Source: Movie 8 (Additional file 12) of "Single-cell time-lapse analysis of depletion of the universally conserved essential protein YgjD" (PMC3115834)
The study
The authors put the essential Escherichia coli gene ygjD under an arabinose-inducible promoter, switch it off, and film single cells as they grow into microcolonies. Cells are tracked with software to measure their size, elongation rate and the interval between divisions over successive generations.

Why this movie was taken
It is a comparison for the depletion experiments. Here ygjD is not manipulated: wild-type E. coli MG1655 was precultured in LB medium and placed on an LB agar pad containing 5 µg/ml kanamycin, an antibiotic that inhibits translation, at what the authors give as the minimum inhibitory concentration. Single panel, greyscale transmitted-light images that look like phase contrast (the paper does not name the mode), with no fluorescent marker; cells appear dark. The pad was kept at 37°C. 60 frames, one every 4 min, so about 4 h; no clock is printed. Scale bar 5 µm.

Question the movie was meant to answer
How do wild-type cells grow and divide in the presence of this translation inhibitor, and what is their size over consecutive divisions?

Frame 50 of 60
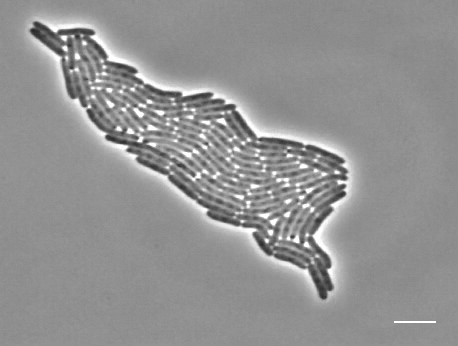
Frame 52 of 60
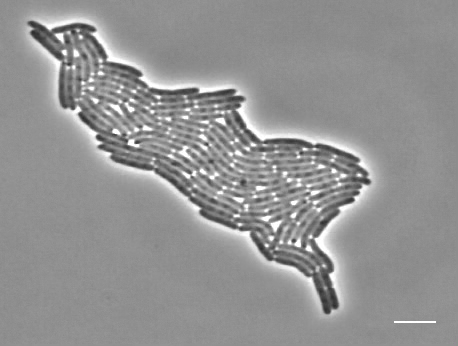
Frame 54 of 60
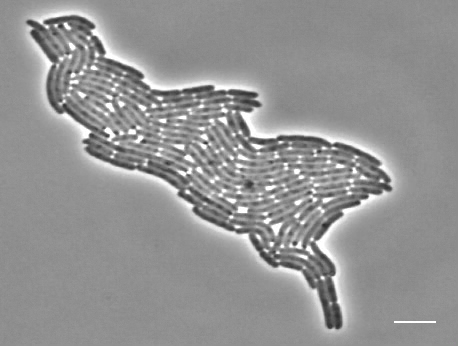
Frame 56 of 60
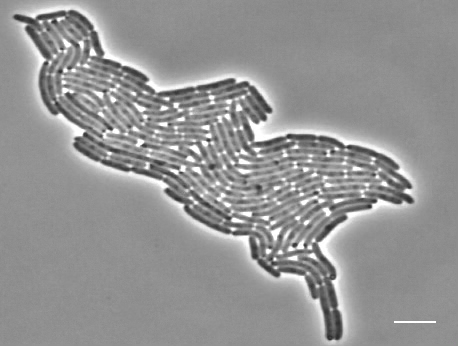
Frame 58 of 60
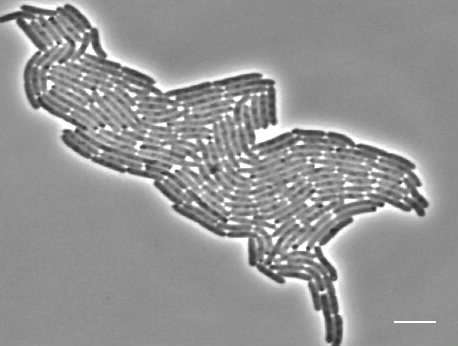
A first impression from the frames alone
Growth becomes patchy, with slow clusters mixed among fast ones. Measured in the notes: by frames 54–58 about a quarter of the colony expands more slowly than one doubling in 80 min, against 2–3% in the study's drug-free film, while some edge rods still double in 25–30 min. Slow patches occur at the edge too, so depletion at the colony centre is a poor explanation. Inference: because neighbours are usually relatives, clustering could mean that slow growth is inherited. A feedback could also split the population, since a cell with poor translation dilutes the drug and damage more slowly by growth. The movie cannot separate inheritance from local mechanics or pad variation.

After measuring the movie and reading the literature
Uneven growth under kanamycin, perhaps by family
In one E. coli microcolony on kanamycin, growth slows and becomes uneven while a chloramphenicol colony growing at a similar rate stays even, and relatives may slow together, though the family evidence is modest.

On kanamycin this single wild-type colony first speeds up, then slows. Its area doubling time goes from 23.5 min at frames 21-26 to 41 min at frames 51-56, while drug-free colonies stay near 20 min. The reader's patches sit on top of this general decline.

The patches are real. Points growing slower than an 80-min doubling make up 10%, 12% and 21% of the colony in three successive windows. A fixed cutoff exaggerates the contrast with a fast drug-free film, so the fairer comparison is chloramphenicol, with the same frame spacing, similar area and a 35-36 min doubling. There only 0.6-1.8% is slow and the spread is two to three times smaller, even when the kanamycin film is reduced to the same pixel size. Unevenness starts before frame 50. It is strongest near the edge and rare in the deepest cells, which rules out central starvation. Three edge rods checked directly agree in direction: two barely or slowly lengthen, one lengthens fast, though neighbours blur some lengths.

Does slowness follow family? The evidence is suggestive, from one colony, without the same test in a control film. The 16 cells of frame 28 were followed by flow. In 13 of 16 both halves, roughly future sisters, later grow on the same side of the average. Halves correlate 0.58, touching unrelated units -0.02; permutation p is 0.016, or 0.015 after depth correction.

Several results go the other way. Dropping small, poorly tracked units gives p of 0.05-0.06, and sister clones correlate 0.50 with p=0.057 on a pedigree read by eye. Frames 44-50 alone show no excess over neighbours. Only 2 of 6 cells with a very slow half have two slow halves, and only 1 of 4 sister pairs containing a slowest clone has both slow. Early clone rates do not predict the last ones (r=-0.05), although ranks persist between the last two periods (r=0.63). Some clone outlines cut through rods. I put the family explanation at about even odds, with local mechanics the main rival.

Cause is untested. A dark inclusion in one slow rod suggested aggregates, but dark foci do not mark slower growth. Two growth peaks, and a feedback that splits the population, are not shown.

The paper says only that cell size did not decrease on kanamycin; its Figure S4 stops before this window and has no growth rates. The nearest paper I opened, PMC6112618, shows inherited aggregates after stress, streptomycin included. What may be new is uneven, perhaps family-linked growth during kanamycin exposure. A second colony and full cell tracking would decide it.

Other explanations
1. Local mechanics or crowding (20%): for: slow points hug thin arms and concave edges; orientation of pairs unmatched. Against: a chloramphenicol colony of similar area and mean growth stays even; depth correlates only 0.20 with growth; touching unrelated units do not correlate at f44-57.
2. Pad or drug micro-gradients (10%): for: single pad; slow zones on outer flanks; touching units correlate 0.20 at f44-50. Against: adjacent clones 1 and 2 differ twofold (2.08 v 1.04/h); a gradient should make touching neighbours alike at f44-57.
3. Optical-flow or label-drift error as main source of the family pattern (15%): for: edge bias, leaking outlines, tiny units; leakage between labels would push touching clones apart. Against, for patchiness itself: controls at the same spacing and pixel size are even and slow rods are visible by eye.
4. Out-of-plane growth (3%): a dark round body in the interior at f52-58; but slow points are mostly near the edge.
5. Starvation at the centre (2%): the deepest cells have the fewest slow points.

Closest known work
PMC6112618 (opened, passages only), the nearest paper opened: MG1655 microcolonies; sublethal streptomycin gives phase-visible protein aggregates; after sublethal stress aggregates are inherited asymmetrically for many generations. Same: an aminoglycoside leaves inherited differences among relatives. Different: followed after stress was removed, and heat-induced aggregates gave no significant growth defect of their own. Left as new: uneven, possibly family-structured growth during continuous kanamycin, against an even chloramphenicol colony.
Not opened, listing only: PMC6147132 (minicells remove streptomycin damage, lineages tracked); PMC11578582 and PMC12802146, ageing, aggregates and growth decline in E. coli; PMC9973319 (bioenergetic state and aminoglycoside susceptibility).
Growth bistability in resistant strains on translation inhibitors is recalled from memory only; the search returned no matching paper.

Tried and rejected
Whole-cell segmentation of the packed interior: over-split or merged, replaced by flow. Dark foci as the cause: one dark inclusion is seen in a slow rod from f50, but growth at detected foci (1.27-1.32/h) is no lower than at depth-matched points (1.23-1.25/h), and foci counts are not clearly kanamycin-specific. S1 flow at f72-80: failed. Central starvation: rejected. First area threshold failed on S11 and S1, redone. The resampling p of 0.000 for halves v neighbours is not relied on; the permutation test of a check replaces it.

